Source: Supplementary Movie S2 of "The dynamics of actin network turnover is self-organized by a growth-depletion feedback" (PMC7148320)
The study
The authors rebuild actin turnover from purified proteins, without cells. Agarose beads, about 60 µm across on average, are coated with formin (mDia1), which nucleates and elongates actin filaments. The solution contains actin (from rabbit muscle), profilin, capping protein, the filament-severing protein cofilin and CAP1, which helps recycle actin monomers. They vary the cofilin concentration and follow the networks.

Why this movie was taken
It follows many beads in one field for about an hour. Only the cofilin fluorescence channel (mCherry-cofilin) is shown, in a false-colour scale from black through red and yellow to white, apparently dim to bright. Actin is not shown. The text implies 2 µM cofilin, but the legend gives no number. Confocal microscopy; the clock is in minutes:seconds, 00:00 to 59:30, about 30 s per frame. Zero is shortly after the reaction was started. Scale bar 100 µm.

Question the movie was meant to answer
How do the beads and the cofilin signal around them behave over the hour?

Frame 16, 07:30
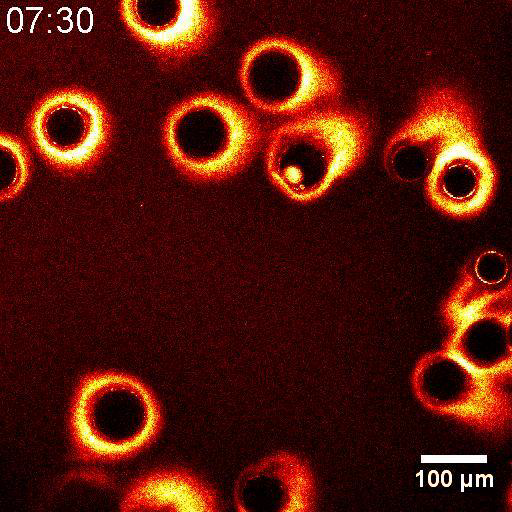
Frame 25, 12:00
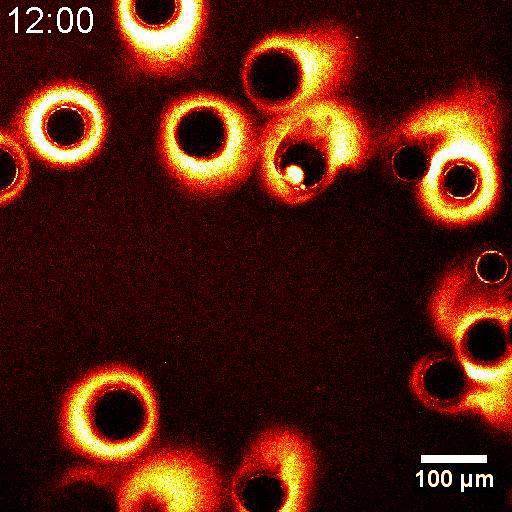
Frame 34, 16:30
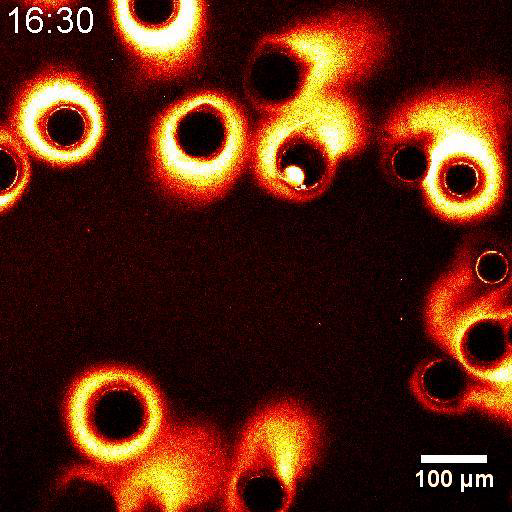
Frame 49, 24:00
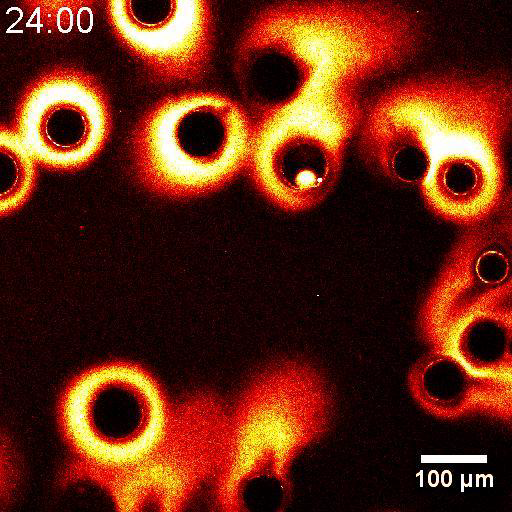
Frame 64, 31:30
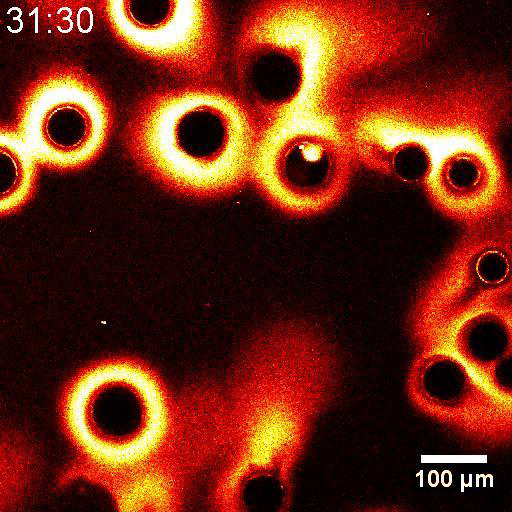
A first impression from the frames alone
Rotation passes from the coat to the bead, with the sense reversed. Seen: the left-hand and central-left coats turn clockwise and the lower-left coat counterclockwise around still beads. Each bead later spins in the opposite sense inside a coat that has stopped or nearly stopped. Inference: an internal torque between formin surface and filaments persists and moves whichever partner is freer. Formin-driven growth is known to generate force, but a sustained bead-coat torque pair switching partners is not explained by the background.

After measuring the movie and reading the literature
Actin coat turns first, bead later turns back
On three of the ten formin-coated beads examined, the surrounding actin-cofilin coat first turns around a motionless bead and the bead later starts spinning steadily the opposite way, but other beads in the same field do not follow this order.

Formin-coated beads grow a shell of actin that cofilin decorates. The first reader saw the shell turn around a still bead, then the bead turn the opposite way. I unwrapped each bead into angle-time maps and measured the rim speckles, which ride on the bead, and the coat further out.

What the data refuse should come first. No tracers, bleach marks or actin channel exist here, so torque, adhesion and material rotation of the coat are untested. The one available test of a persisting rotation that merely changes partner, continuous bead-coat slip, fails in two of three beads. The left outer coat stops about six minutes before its bead starts, with its inner pattern already reversing; central-left slip falls to zero and then jumps. The spot bead spins in the sense of its earlier coat drift, the right bead is ambiguous, and the top coat stops without its bead taking over. Three opposite senses out of four readable ones could be chance.

The sequence itself is clear on three of ten beads. The left coat turns clockwise, 305 degrees by frame 25, while the rim moves about 5 degrees by frame 40; the rim then turns counterclockwise at 31 degrees per minute until the end. The lower-left pair is the mirror image: coat counterclockwise at 16, bead clockwise at 21-22 from about frame 38. The central-left coat turns clockwise at 10, slowing to nothing, and its bead starts counterclockwise at 24 near frame 75. After release the left outer coat is still, while the other two drift slowly with their beads. Field registration is zero across frames 35-48.

Six of ten beads spin, four counterclockwise and two clockwise, against one fixed molecular handedness. Rate times rim radius gives 0.17-0.28 µm/s, close to the supplement's 0.2 µm/s for single filaments and far above 0.02 for network growth. I infer that leaning filaments push bead and coat apart tangentially, with whichever is freer moving. A moving density pattern remains possible: finer lower-left modes turn alike over most of the depth, but its coarsest mode stands still for part of the time.

Single beads in S1 and S3 do not spin. The source paper reports spinning in one sentence and in Fig. S5, which seems to show this movie's spot bead after its start, at 1.5 µM cofilin. I found no mention there, or in searches limited to open abstracts, of coat rotation, a still-bead phase or reversal. What is new is the observed order on three beads in one movie; its cause is open.

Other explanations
1. Independent events with random senses (about 30%). For: 3 of 4 is no better than chance; gaps between coat stop and bead start; spot bead. Against: near-direct switch in the lower-left bead; similar slip speeds in the left bead before and after.
2. Travelling thickness or nucleation pattern rather than material coat rotation (about 25%, can coexist with the others). For: no bleach marks; in the lower-left coat m=1 and finer modes move differently; m=1 and m=2 phases shift with radius. Against: finer modes turn at the same rate over most of the coat depth, and the strongest lower-left mode (m=3) shifts only about 9 deg over 24 px.
3. Gear coupling or drag through merged coats (about 10%). For: left and edge beads are opposite and start within about 4 frames of each other; left, lower-left, spot and edge onsets cluster at frames 36-45. Against: central-left and spot are same-sense neighbours.
4. Formin-filament helical torque (<10%): predicts one handedness; both occur.
5. Fluid flow, stage motion or drift (<5%): neighbours spin oppositely, others not at all; registration zero at frames 35-48.
6. Wobble or tracking artefact (<2% for rims): speckles trace continuous oblique lines. Wobble may well produce the m=1 coat residue after release.

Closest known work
Nearest opened: PMC7148320 (source): bead spinning is theirs. Left as new: the earlier coat turning round a still bead and the opposite later spin on 3 of 10 beads, the rates and both handednesses.
PMC5698482 (opened, keyword passages): mDia1 rotates relative to its filament about the filament axis and is torque-sensitive; single filament, not a bead turning in a coat.
Not opened, search openings only: PMC6586355 (Arp2/3 and formin networks on polystyrene microbeads, sizes); PMC3486854 (ellipsoidal beads propelled by actin tails, bistable orientation); PMC2738636 (symmetry breaking of Arp2/3 gels, translation).
Searches returned no coat-then-bead counter-rotation. They cover titles and abstracts of open papers only.

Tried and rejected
Two centre trackers failed (wrong seed offset, drift to coat edges) and were replaced. Rejected: strict continuity of relative rotation (fails in 2 of 3 beads), universality (spot, top), image shift as trigger (zero registration), gear coupling as a general rule, fixed chirality. Early 'rotation' of the central-left rim is below noise. The edge bead gave a false 0 in the full-circle test because of the static image border; the arc-only test recovered its spin, and at frames 91 and 109 on even that test peaks at 0 with low correlation. Passive tracers not tested: specks too few and transient. Main figure images not opened.

